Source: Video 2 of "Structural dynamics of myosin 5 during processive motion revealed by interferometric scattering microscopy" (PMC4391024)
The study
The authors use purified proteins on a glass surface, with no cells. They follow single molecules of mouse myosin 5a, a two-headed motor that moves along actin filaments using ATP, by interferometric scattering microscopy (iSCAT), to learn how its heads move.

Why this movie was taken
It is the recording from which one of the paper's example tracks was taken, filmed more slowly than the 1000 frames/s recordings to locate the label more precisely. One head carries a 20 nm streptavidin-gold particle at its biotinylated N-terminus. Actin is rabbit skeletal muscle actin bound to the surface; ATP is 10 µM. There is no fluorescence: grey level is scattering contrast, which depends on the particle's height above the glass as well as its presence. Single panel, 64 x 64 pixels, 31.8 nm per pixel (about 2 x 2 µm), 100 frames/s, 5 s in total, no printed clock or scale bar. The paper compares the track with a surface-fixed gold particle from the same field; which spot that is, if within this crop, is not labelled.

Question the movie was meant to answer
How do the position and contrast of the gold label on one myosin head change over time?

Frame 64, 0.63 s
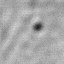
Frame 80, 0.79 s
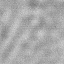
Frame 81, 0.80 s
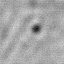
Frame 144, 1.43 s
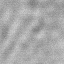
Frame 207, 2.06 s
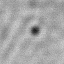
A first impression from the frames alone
Long searches by the labelled head are followed by a quick partner step. Seen (frame-by-frame measurements in the notes): after the four longest detached phases (about 90, 70-80, 50 and 40 ms, landing at 3.41, 3.99, 4.13 and 4.69 s) the putative partner shift follows within about 0.09, 0.03, 0.05 and 0.05 s. After the six detached phases of about 30 ms or less it follows after about 0.08, 0.31, 0.42, 0.46, 0.03 and 0.15 s. Established: while one head is detached the bound partner is free of forward strain, and strain is thought to slow ADP release from a leading head. Inference: the partner may start losing ADP and binding ATP while the labelled head searches, so it is ready to leave soon after landing. A long search would then be partly repaid by a short wait, but would also bring the motor closer to falling off. The difference in waits (about 0.2 s) exceeds the difference in search times, so a head start alone is probably not enough. All long searches also fall in the later part of the run, which is a strong confound.

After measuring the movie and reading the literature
Long head searches, quick partner steps: unproven
In one 5-second run of one walking myosin molecule, 4 of 4 long searches by the labelled head were followed within 0.1 s by a small shift thought to mark the partner's step, but so were 3 of 7 short ones, and with only 11 steps in a run that also speeds up, a real link cannot be told from chance.

The tests that would decide this, many runs at steady pace and a labelled partner, cannot be run on one movie. What follows concerns 11 steps of one molecule.

Myosin 5a swings its rear head forward while the partner holds on. The proposal was that a long search by the labelled head is repaid by a quick partner step, because the partner's chemistry advances while it stands alone.

The raw measurements hold. The label dims for 1 to 9 frames at each of 11 steps. The small backward shift, which the paper ties to the partner's step (Fig 5), appears in 10 of 10 complete dwells at the reader's times and has the published size. Drift, repeated frames and brightness do not explain it. That the shift is the partner's step is taken from the paper, not seen here.

The link is weak. Waits of 90 ms or less follow 4 of 4 searches of at least 40 ms and 2 of 7 shorter ones. At that cut the means are 57 and 238 ms (p=0.048; 0.03 with the unfinished last step). But counting the two 30 ms searches as long gives 160 and 175 ms; allowing for the choice of cut gives p=0.13, and adjusting for the labelled head's own wait in the same dwell gives p=0.24. The rank correlation is -0.27, p=0.45.

The run also speeds up. Half-cycle waits fall from about 330 to 72 ms (p=0.009), the two waits of a dwell correlate at 0.89, and the B wait, which a partner head start should not touch, falls from 390 to 82 ms. Three of 4 long searches lie in the fast part. Simulated speed-up without memory of the search gives so large a difference in 11-41% of runs, depending on where the speed-up is placed; a head start raises this to 16-50%.

Two results go against chance plus pace: four waits this short are rare in those simulations (0.4-2.7%; 4-14% with a head start), and the 90 ms search sits in a slow dwell. So a head start is not excluded. At constant pace it should average only about 30 ms.

Published models already let the bound head's clock run during the search (PMC7054003) and treat early release as a route to falling off (PMC7211485). The source paper gives search and wait distributions separately and does not pair them. Video 1 has 3 steps and no long search. The cause of the speed-up is untested.

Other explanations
1. Kinetic head start: the bound partner loses ADP while the labelled head searches. Main cause of this pattern: about 20%. For: established kinetics; consistently raises the simulated chance of the data. Against: with the paper's 10.6 /s rates it predicts about 30 ms difference at constant pace, not 181 ms (P=0.03); no graded relation, as 30 ms searches precede waits of 310 and 420 ms while 10 ms searches precede 80, 450, 20 and 150 ms.

2. Extra coupling beyond a head start. About 6%. For: observed difference exceeds a head start; the slow-stretch event. Against: not significant once the cut choice (p=0.13) or B wait (p=0.24) is allowed for.

3. The small shift is not the partner's step. About 2% as the cause; untested here, as the partner is unlabelled. Against: tail tracking in Fig 5, at 1 uM ATP and 20 frames/s.

4. Imaging or detection artefact. About 2%. Drift, brightness and repeats excluded; 10 ms frames leave the 20-30 ms waits uncertain.

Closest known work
Nearest, PMC7054003 (opened in part): a myosin V model in which the bound leg detaches at a constant 12 /s during the free head's search, ending the run if it wins. Same: the partner's clock runs during the search, and long searches risk falling off. Left as new, if it were real: a measured step-by-step link between search time and the next wait. This movie does not establish it.

PMC7211485 (opened in part): ADP release and ATP binding in the trailing head before phosphate release in the other may unbind the motor. Same race; theory, no search-wait pairing.

PMC3572133 (opened in part): dwell-time distributions and gating; no search duration.

PMC5647391 (opened in part): network model with detachment from states in which a head holds ATP; averages only.

PMC3075224 (abstract opening only): recovery stroke during the myosin Va step.

Seven searches found no measured search-wait correlation; they cover open papers only.

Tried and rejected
Other cut-offs (>=2, 3, 5, 8 frames): none reaches p<0.05. Rank, partial and stratified tests: null. Correction for choosing the cut, adjustment for B wait, leave-one-out, inclusion of the censored step, +/-1 frame jitter, and three placements of the speed-up: only inclusion of the censored step strengthened the link, and dropping step 1 or step 8 gave p=0.04 and 0.016. Neighbouring waits as controls gave correlations as large as the claimed one (previous B +0.37, previous A +0.33, next-dwell A -0.48). Drift, spliced frames and brightness rejected. Video 1: too few steps. My earlier wording that the pace change mostly explains the pattern was too strong: it depends on where the speed-up is placed.

